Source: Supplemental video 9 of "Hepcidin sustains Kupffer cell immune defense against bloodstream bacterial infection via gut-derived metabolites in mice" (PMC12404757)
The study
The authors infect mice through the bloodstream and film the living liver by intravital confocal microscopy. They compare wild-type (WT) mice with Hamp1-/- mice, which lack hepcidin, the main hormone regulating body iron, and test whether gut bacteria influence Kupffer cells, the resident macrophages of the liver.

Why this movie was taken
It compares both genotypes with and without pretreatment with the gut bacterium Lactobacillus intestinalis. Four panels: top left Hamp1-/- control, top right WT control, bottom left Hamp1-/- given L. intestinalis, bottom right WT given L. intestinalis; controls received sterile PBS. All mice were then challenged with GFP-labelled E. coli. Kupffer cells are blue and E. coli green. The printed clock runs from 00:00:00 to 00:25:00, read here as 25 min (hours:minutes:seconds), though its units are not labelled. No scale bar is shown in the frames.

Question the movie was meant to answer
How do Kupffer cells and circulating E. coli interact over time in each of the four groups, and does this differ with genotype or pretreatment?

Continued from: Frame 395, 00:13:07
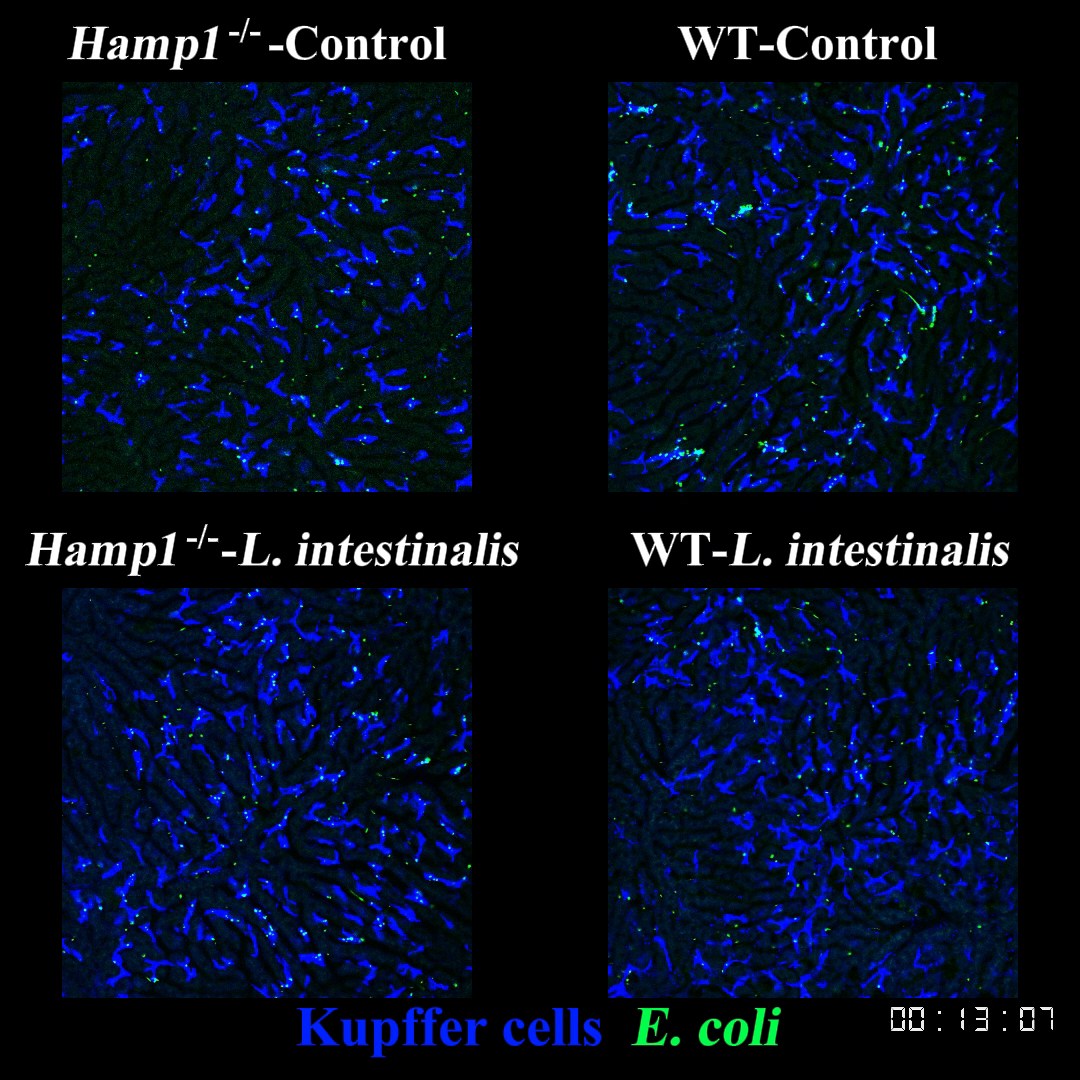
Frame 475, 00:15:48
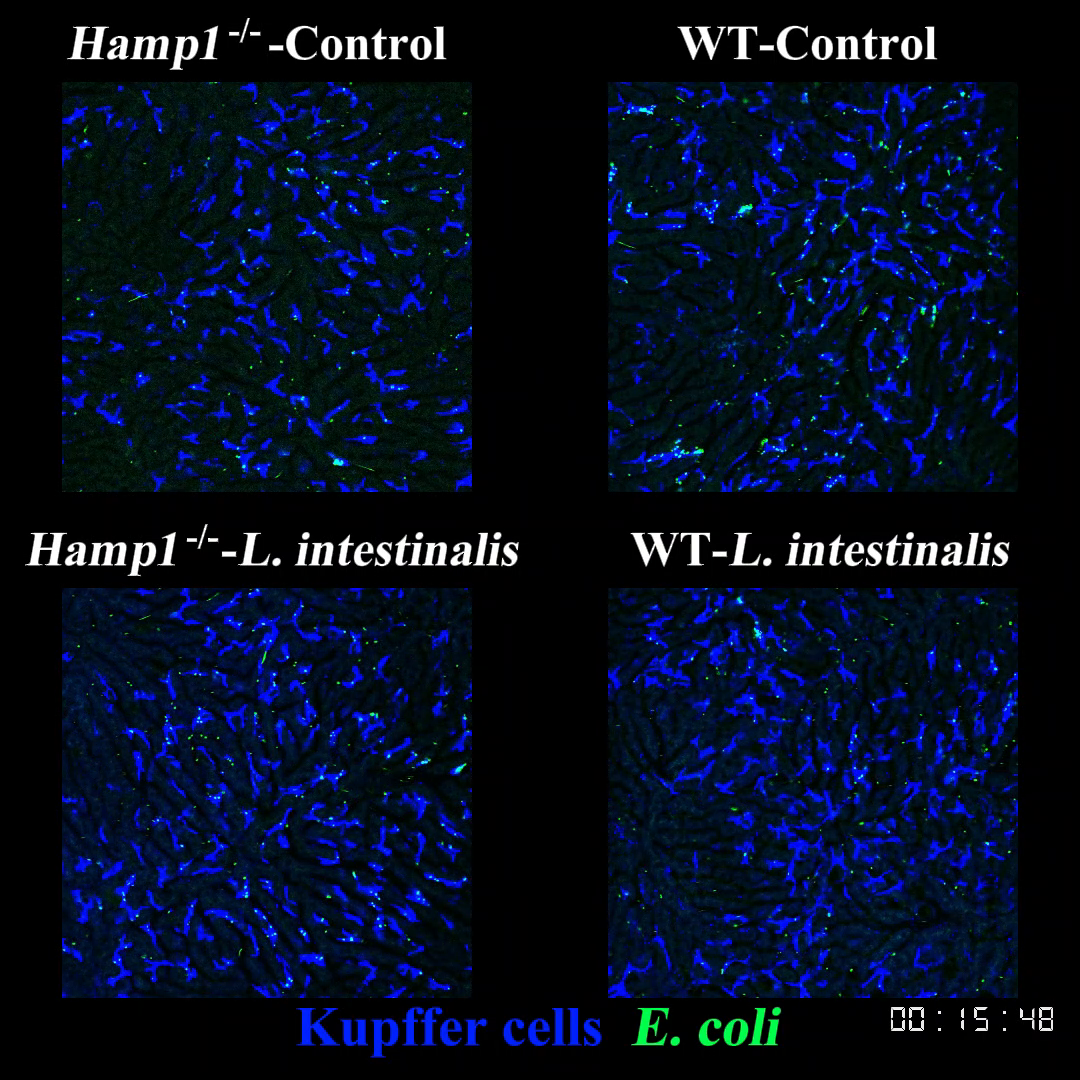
Kupffer cells show little net gain in any liver over these nearly three minutes, but individual loads move in opposite directions. In the WT control most large clusters keep their places; one that had been shrinking now loses roughly two-fifths more of its signal although the Kupffer cell beneath it looks unchanged. Detachment, digestion or quenching of GFP in an acidifying phagosome could each do this; a focal shift is less likely because the cell body stays in view. Streaks recur in the sinusoid beside another loaded cell without enlarging its load, so several bacteria have probably passed it, consistent with local saturation but not proof.

Untreated *Hamp1*-/- cells still receive traffic, with new streaks crossing their sinusoids. The cell that doubled its load by 00:13:07 brightens again and now carries a large, compact cluster, the exception among neighbours holding one or a few spots. Its retention and growth show that any defect is uneven or partial.

Treated *Hamp1*-/- keeps its row and older clumps. Treated WT retains its early cluster, and loose *E. coli* keep changing position around it.

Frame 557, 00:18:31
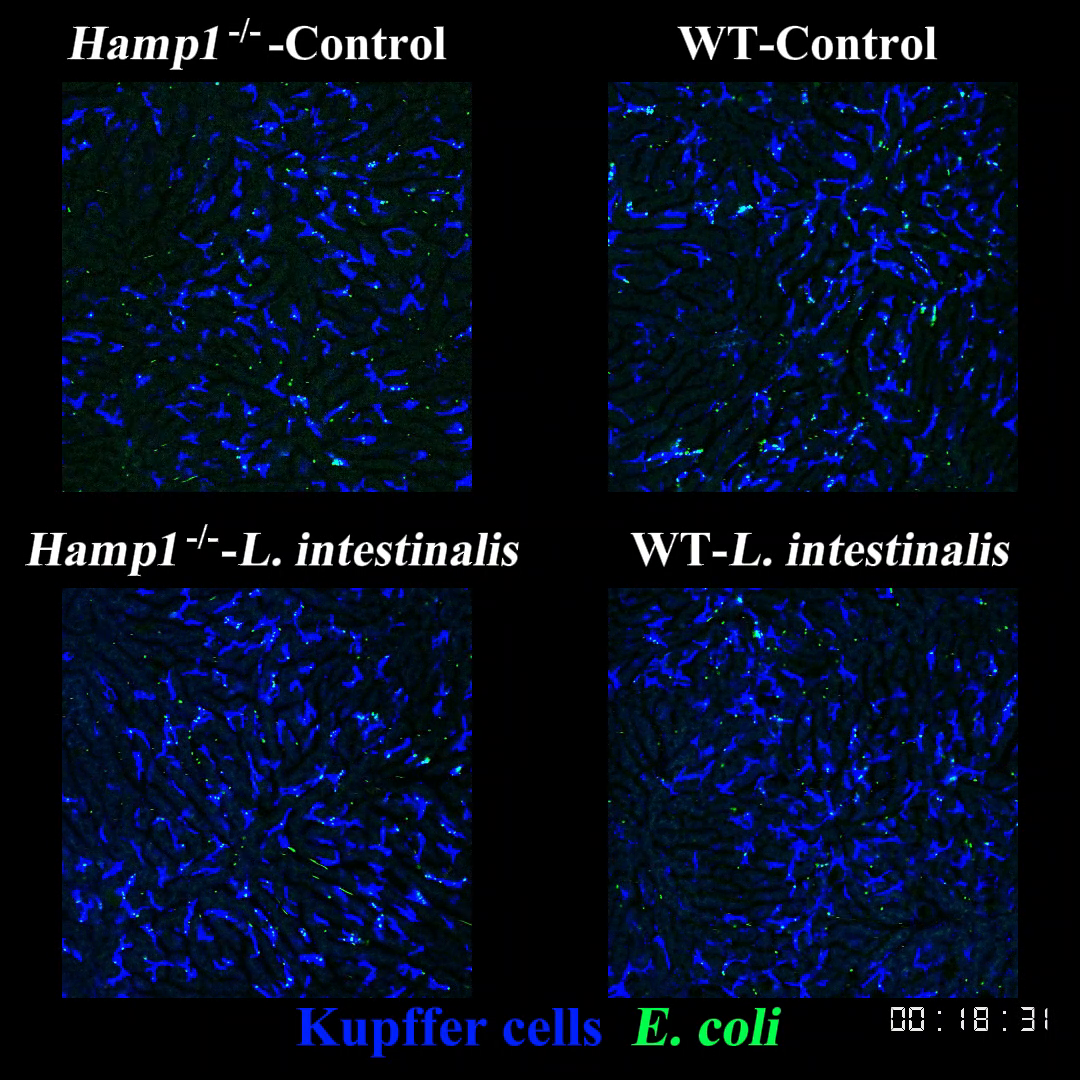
Capture continues more than eighteen minutes in, and treated WT shows it best. One cell away from the early cluster brightens and keeps its GFP signal, and it is not alone: fixed spots on Kupffer cells there rise from about 70 to 84, with new deposits on cells scattered across the field. These macrophages are still loading, so the low early load in this liver reflects a slow start more than a block in capture.

In treated *Hamp1*-/-, several streaks lie along neighbouring, roughly parallel sinusoids, probably bacteria carried by flow during one scan. The existing row and clumps persist without a matching rise in bound load, so passage through a sinusoid does not guarantee capture. Untreated *Hamp1*-/- keeps its many small groups and its one large cluster while loose bacteria keep crossing its channels.

In the WT control, one large cluster has drawn into a more compact body that overlaps its Kupffer cell more fully, as expected if the macrophage is gathering or engulfing its catch, though a slight focal shift could add to this. The shrinking cluster keeps fading, while small spots accumulate on other cells.

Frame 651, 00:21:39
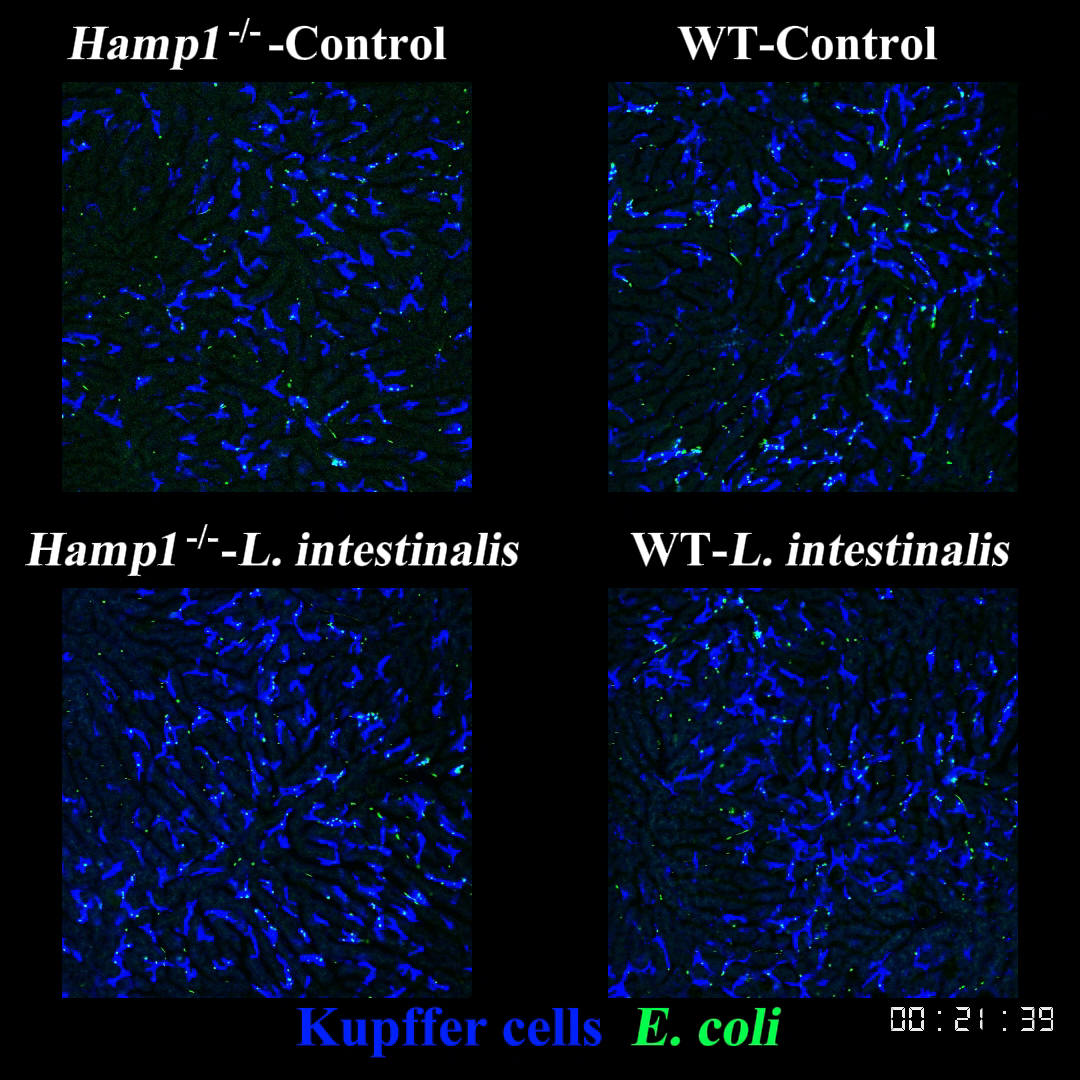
Kupffer cells still capture bacteria more than twenty-one minutes in, most clearly in treated WT. There the cell that brightened before 00:18:31 keeps its GFP signal, the early cluster persists, and about 20 more fixed spots have appeared on Kupffer cells, so nearly half of its cells now carry bacteria. Its load has passed that of untreated *Hamp1*-/- and is still rising, which argues against weak capture as the reason for its slow start.

In treated *Hamp1*-/-, the streaks in neighbouring parallel sinusoids have vanished while the older row and clumps remain. Those bacteria were therefore most likely in transit and left no obvious new load nearby.

In the WT control, the cluster that drew together by 00:18:31 remains compact on the same cell. The shrinking cluster is almost gone, yet its Kupffer cell is still in view, and small spots keep appearing on other cells; the load is being redistributed over more macrophages, although GFP cannot say whether lost signal means killing or release. Untreated *Hamp1*-/- retains its small groups and one large cluster without a clear rise.

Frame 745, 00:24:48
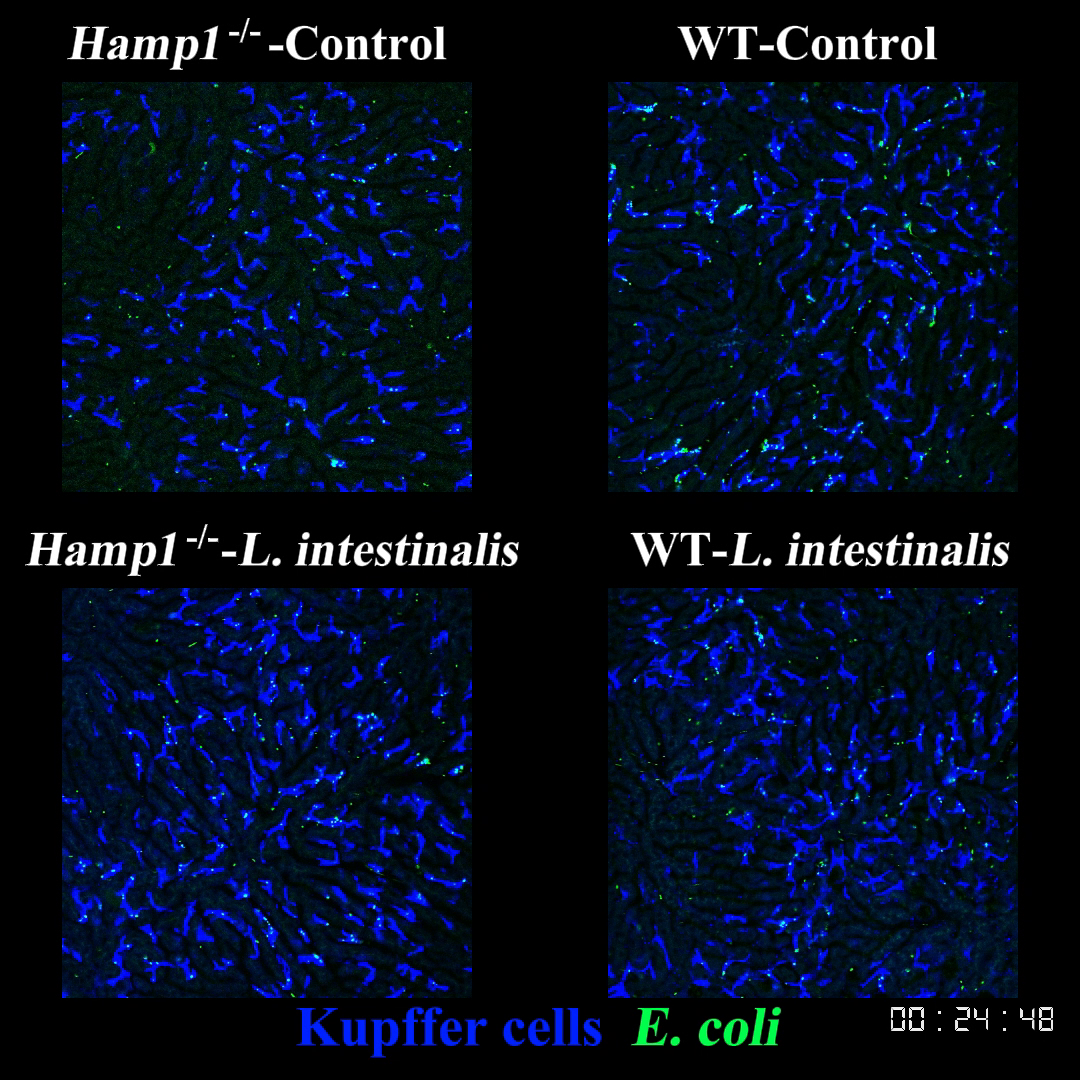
Kupffer cells end the recording along different courses. Treated WT is still loading: its late-loaded cell keeps its GFP signal and about a dozen more fixed spots appear on Kupffer cells, although the early cluster is about a fifth dimmer; partial digestion, detachment or a focal shift could explain that. Bacteria still circulate, at roughly half the early traffic in the WT control.

In the WT control, most large clusters remain on the same cells, but several are well below their earlier peaks and one has essentially vanished, while the number of bound spots has kept creeping up. Its load is now spread over more cells.

Over 25 minutes, untreated *Hamp1*-/- loaded for about eight minutes and then held a low plateau, apart from one heavily loaded cell. Treated *Hamp1*-/- kept gaining until about 13 minutes and ends with over one and a half times as many bound spots. This fits partial recovery of capture after *L. intestinalis*, perhaps through gut-derived signals that tune the macrophages, but more bacteria also passed through that field. Treated WT started almost empty and rose throughout, ending above untreated *Hamp1*-/- but below its own control. With one field per group and no killing readout, the comparison remains suggestive.

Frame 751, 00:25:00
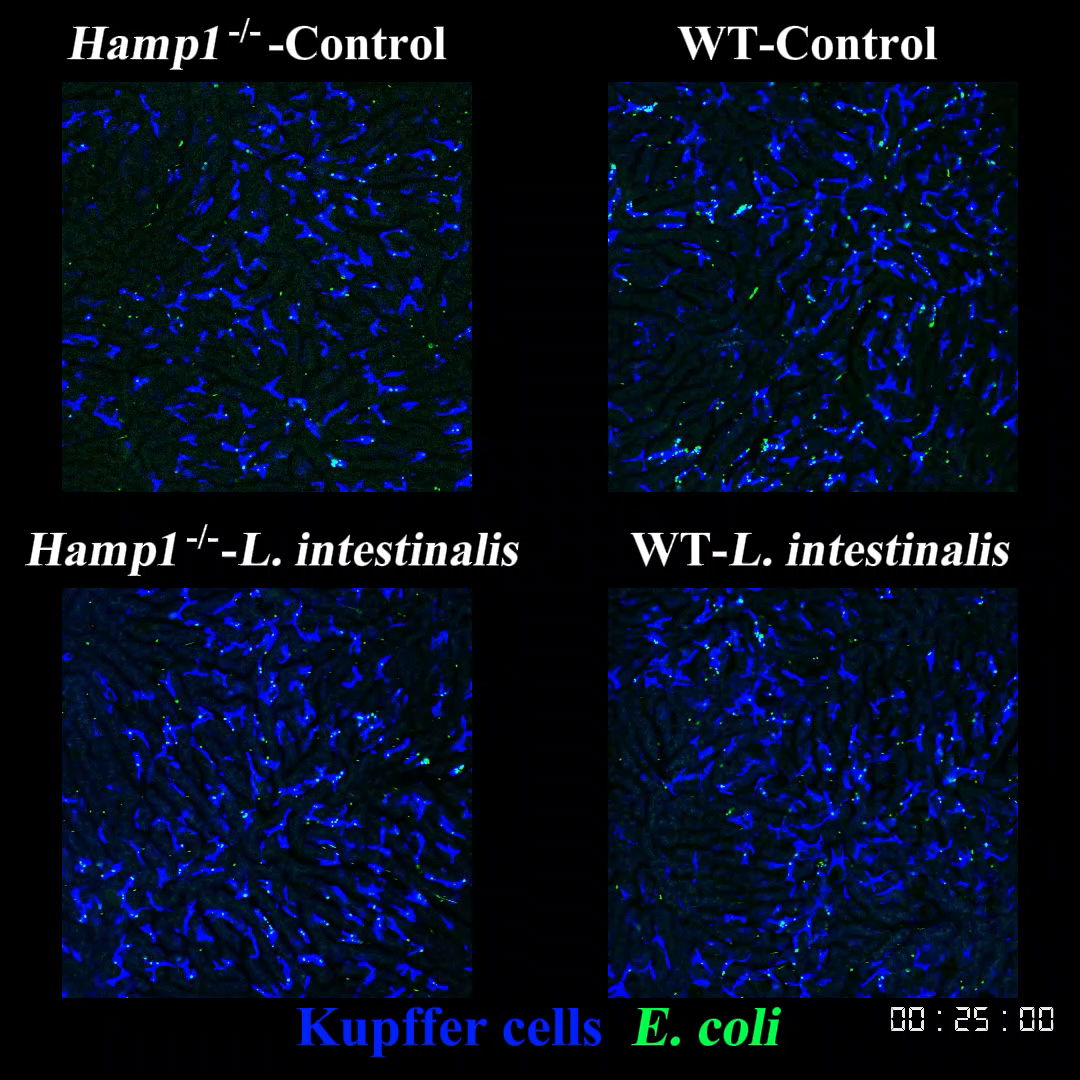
Kupffer cells keep their captured bacteria through these last 12 seconds while others move past them in the blood. In treated *Hamp1*-/-, a streak in one sinusoid disappears and new ones appear in others, while the established clumps and rows stay on the same macrophages. In the WT control, a new streak appears in a sinusoid with few Kupffer cells, and the remaining large clusters do not change. Untreated *Hamp1*-/- also shows new streaks in its sparsely populated region, so bacteria there probably pass with little chance of contact; its one compact, bright cluster stays on its cell.

Treated WT retains its early and late-loaded cells, with no further loss from the early cluster. Some GFP spots beside no visible Kupffer cell stay fixed, so not every "loose" bacterium is circulating. Twelve seconds is too short to judge digestion.

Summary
Kupffer cells filter blood by staying anchored inside liver sinusoids and binding bacteria that flow brings to them; in other work, CRIg and scavenger receptors contribute to capture, followed by engulfment and killing [PMC9342791]. At 00:00:00, *E. coli* were in all four livers, already bound at about 50 sites on Kupffer cells in the WT control, about 15 in each *Hamp1*-/- liver and almost none in treated WT. Loading then ran at different speeds. The WT control rose steeply for about ten minutes; untreated *Hamp1*-/- levelled off by about eight; treated *Hamp1*-/- gained until about 13; treated WT rose throughout. At 00:24:48 the bound spots numbered roughly 190, 90, 145 and 115 respectively. Kupffer cells barely moved, but their cargo was not static: small spots came and went, and several large WT control clusters shrank after about ten minutes, one nearly disappearing by 00:21:39 while its cell stayed in view. Passing bacteria fell by about half in the WT control but were still present at 00:25:00. Its plateau therefore probably combines falling supply, local saturation, and loss or digestion offsetting capture. GFP cannot show which bacteria were inside cells or dead.

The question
The movie answers this partly. Kupffer cells in every group capture and retain *E. coli*. Untreated *Hamp1*-/- ends with under half the WT control's bound spots, although one cell builds a large cluster by 00:15:48, so any defect is partial. Its field also has about a third fewer passing bacteria early on and less Kupffer cell area, so lower encounter rate explains part of the gap. Treated *Hamp1*-/- ends with over one and a half times its control's load, consistent with partial rescue, but with more traffic. Treated WT starts with less than half the WT control's traffic, stays below that control, and overtakes untreated *Hamp1*-/- by about 20 minutes, so it shows slow loading but no sign of failed capture. With one field per group and no killing readout, genotype and treatment effects remain suggestive. The WT control recording also appears in the study's Supplemental video 1, so that panel is not a second WT liver.

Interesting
1. At 00:05:39, the most loaded twentieth of Kupffer cells in the WT control held nearly half of the bound GFP, falling to about a third by the end as small deposits spread. Local flow or receptor differences could start the unevenness. The pattern is clear, its cause uncertain; tracking labelled plasma with anti-CRIg staining would test both.

2. Some GFP spots stay fixed for minutes away from any visible Kupffer cell, most often in treated WT (about a tenth of its lasting spots). Endothelium, neutrophils or out-of-plane macrophages could hold them. I am fairly sure they are stationary, but not what holds them; z-stacks with endothelial and neutrophil markers would tell.

3. One WT control cluster peaked near 00:07:43 and lost about nine-tenths of its signal by 00:21:39 on a Kupffer cell that stayed visible. Digestion, acid quenching of GFP or release downstream could explain it. The loss is fairly certain, the cause is not; bacteria carrying both GFP and an acid-stable label would separate quenching from release, and viability counts would be needed to show killing.

